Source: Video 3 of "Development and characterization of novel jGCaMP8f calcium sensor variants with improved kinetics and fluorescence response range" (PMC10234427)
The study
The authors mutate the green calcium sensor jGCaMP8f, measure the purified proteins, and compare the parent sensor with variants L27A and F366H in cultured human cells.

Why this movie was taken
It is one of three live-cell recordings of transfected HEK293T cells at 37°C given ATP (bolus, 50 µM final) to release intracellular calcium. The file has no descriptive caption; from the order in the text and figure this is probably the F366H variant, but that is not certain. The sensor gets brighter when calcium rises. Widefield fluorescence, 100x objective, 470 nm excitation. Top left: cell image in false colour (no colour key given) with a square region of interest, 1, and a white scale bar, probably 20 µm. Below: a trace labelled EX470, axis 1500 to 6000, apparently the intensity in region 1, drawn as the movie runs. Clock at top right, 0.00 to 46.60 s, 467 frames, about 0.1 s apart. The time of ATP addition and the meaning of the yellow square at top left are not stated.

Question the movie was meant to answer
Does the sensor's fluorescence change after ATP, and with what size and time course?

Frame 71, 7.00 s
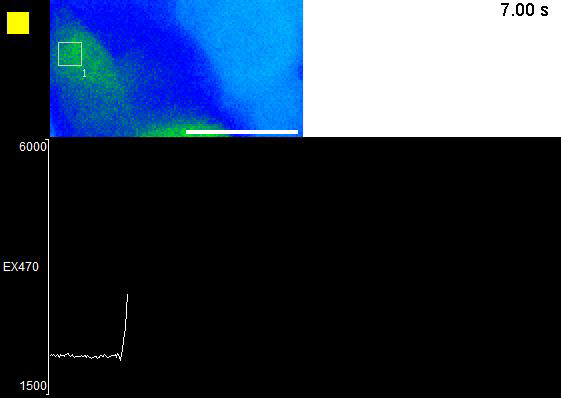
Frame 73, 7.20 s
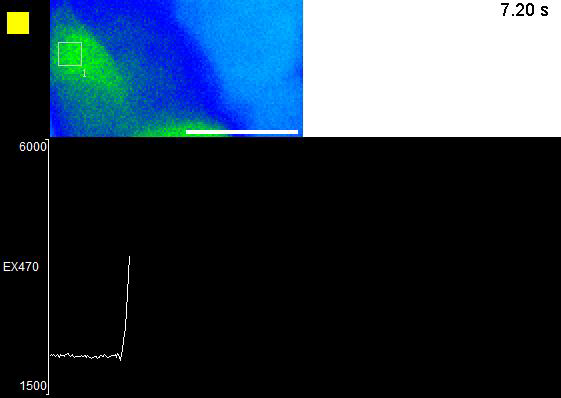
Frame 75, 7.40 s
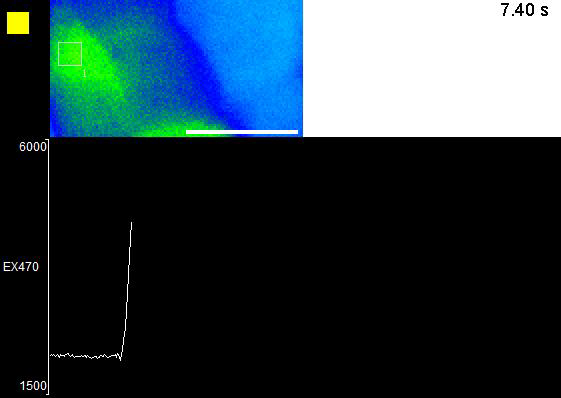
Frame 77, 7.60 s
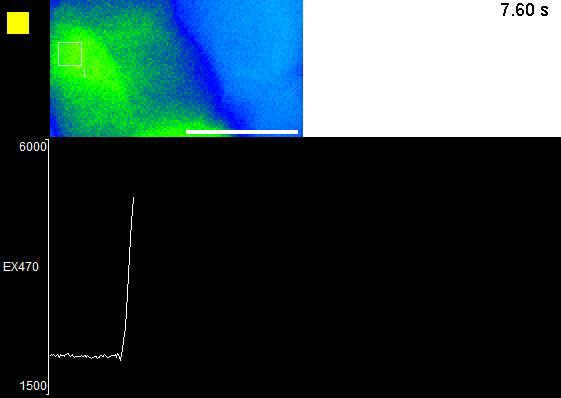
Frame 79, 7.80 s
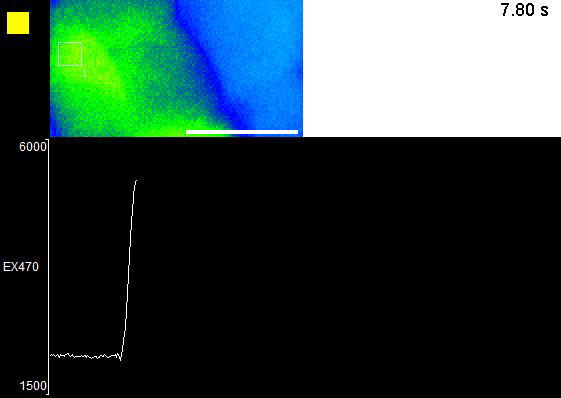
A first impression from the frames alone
Cytoplasm that was dimmer at rest overtakes brighter cytoplasm next to it, so the outward spread is not just a display-threshold effect. Seen: before ATP, the upper strip beyond the border, including a pale wedge ending near region 1, is dimmer than the central cytoplasm facing the margin. From about 7.4 to 7.9 s the upper strip is brighter than that central cytoplasm, which fills in later and is nearly filled by 9.3 s. Inference: if all cytoplasm shared one calcium time course and differed only in thickness or sensor amount, the area brighter at rest should cross each display level first. It does not. This argues against the threshold explanation left open in the notes and favours an earlier or larger calcium rise in the upper strip. That could be a fast intracellular wave running from there toward the margin, or a separate cell. Calcium waves driven by IP3 receptors are known in many cells. Blur from region 1 and a focus change at ATP addition remain alternatives.

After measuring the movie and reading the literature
Neighbouring cells answer ATP at different moments
A patch that was dimmer before ATP briefly outshines the brighter patch beside it because its calcium signal rises about 0.3 s earlier and more steeply; outlines visible before ATP suggest the two patches are touching cells, although why one leads was not tested.

No membrane label, raw data or confocal series is available, so the decisive test of one cell against two could not be run, and the cause of the timing difference is untested.

What is seen is solid. Before ATP the strip near the upper field edge is slightly darker than the cytoplasm facing the margin. It overtakes at 7.1-7.2 s, leads most at 7.7 s, and is caught by 8.8 s. The difference is tens of times the frame noise. The first reader's reasoning also holds: scaled to its own range, the strip reaches half-rise 0.30 s earlier, and its steepest rise is 0.42 s earlier without any baseline assumption. Background subtraction widens the gap. A disturbance at ATP addition is real, but it does not change the ranking; nor do simulated shifts or blur. Light from measured neighbours cannot reproduce the strip.

The reader offered a wave toward the margin or a separate cell. A separate cell is favoured, chiefly because a contrast-enhanced image from before ATP shows three outlines meeting at a dark junction, with the strip and central area on opposite sides. Resting level, rise shape and late signal change near that border.

Several measurements are less friendly. Half-rise varies by 0.4-0.5 s inside apparent single cells in all three movies, more than the gap in question. The timing step at this border is barely steeper than one line inside the left cell and shallower than clear cell borders in the other movies. Clustering merges some cells and splits the left one. Timing by itself therefore does not prove two cells, and a small wave within the central or strip cell remains possible.

Neighbours are offset in both companion movies, by 0.9 and 0.6 s, but the brightness reversal appears only in Video 1. Across the three movies, 4 of 5 measured pairs differ by more than 0.25 s; the bottom and central cells here differ by 0.09 s. This is a handful of HEK293T cells and supports no wider claim.

The paper plots one region per cell and mentions variable responses, without neighbour timing in the parts read. Figure 8a(i) apparently shows this field, labelled jGCaMP8f, with a dim upper lobe. Wide variation in ATP latency, unrelated to resting brightness, is already documented in astrocytes (PMC3201978), and agonist lags in HEK-293 cells (PMC11011116). The observation is sound; its likely cause is ordinary.

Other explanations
Common time course with a display threshold: excluded here; self-normalised half-rise and baseline-free steepest rise differ by 0.30 and 0.42 s. Below 0.02.
Focus or lateral shift: a background step is real, but rank does not change then, and simulated shift or blur fails. 0.02. Defocus was only modelled as blur.
Blur from region 1: strip rises more steeply than any measured source; mixture RMS 0.064 against noise 0.005. As the cause, 0.02; sources outside the field could not be tested.
One cell with a wave from strip to margin: order of half-rise (7.36, 7.66, 7.76 s) fits, and comparable within-cell spreads exist. Against: resting outline, and within the strip half-rise falls by about 0.09 s toward the border before climbing. That reversed gradient is small and near region 1 may include blur. 0.06.
Wave inside the central cell only: 7.53 to 7.76 s. Margin-type signal plus strip and region 1 light fits mid-left with RMS 0.013 against 0.078, but a mixture can mimic a wave. Open.
Nuclear lag: no closed oval late zone was seen in the timing map; no nuclear marker. 0.02.
ATP arrival gradient: untestable without a dye; could set the order, though by itself it would not readily give different rise widths.

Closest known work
Nearest: PMC3201978 (passages opened). In over 750,000 astrocytes given ATP, glutamate or histamine, latency and rise time vary widely and show no obvious correlation with resting fluorescence. Same: cell-specific timing unrelated to resting brightness. Different: cell type, fluo-4, populations rather than touching pairs. Left as new: only this one HEK293T example at about 0.1 s sampling, not a new principle.
PMC11011116 (passages opened): HEK-293 cells answer acetylcholine after a dose-dependent lag to half-height (52 s and 14 s at two doses in one cell). Same: related cells and lag measure. Different: agonist and much longer lags.
PMC10234427 (source, opened in part): variable individual responses only.

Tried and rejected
Threshold explanation: rejected. Strip as a mixture of neighbours: poor fit, while the same method fits the central area to 0.0105. Shift and blur: no reversal; 2-pixel control recovered. First phase correlation failed on a library argument, rerun; its late 4.75-pixel value was not read as pure drift. Timing-step sharpness and clustering as proof of a membrane: rejected as insufficient, because similar timing spreads occur inside apparent single cells. One within-left-cell line (0.045 s per pixel) passes the printed label and was not relied on. Display and trace disagree at rest (trace 2191 before, 1792 after, scalar nearly equal), so timings were repeated after background subtraction.

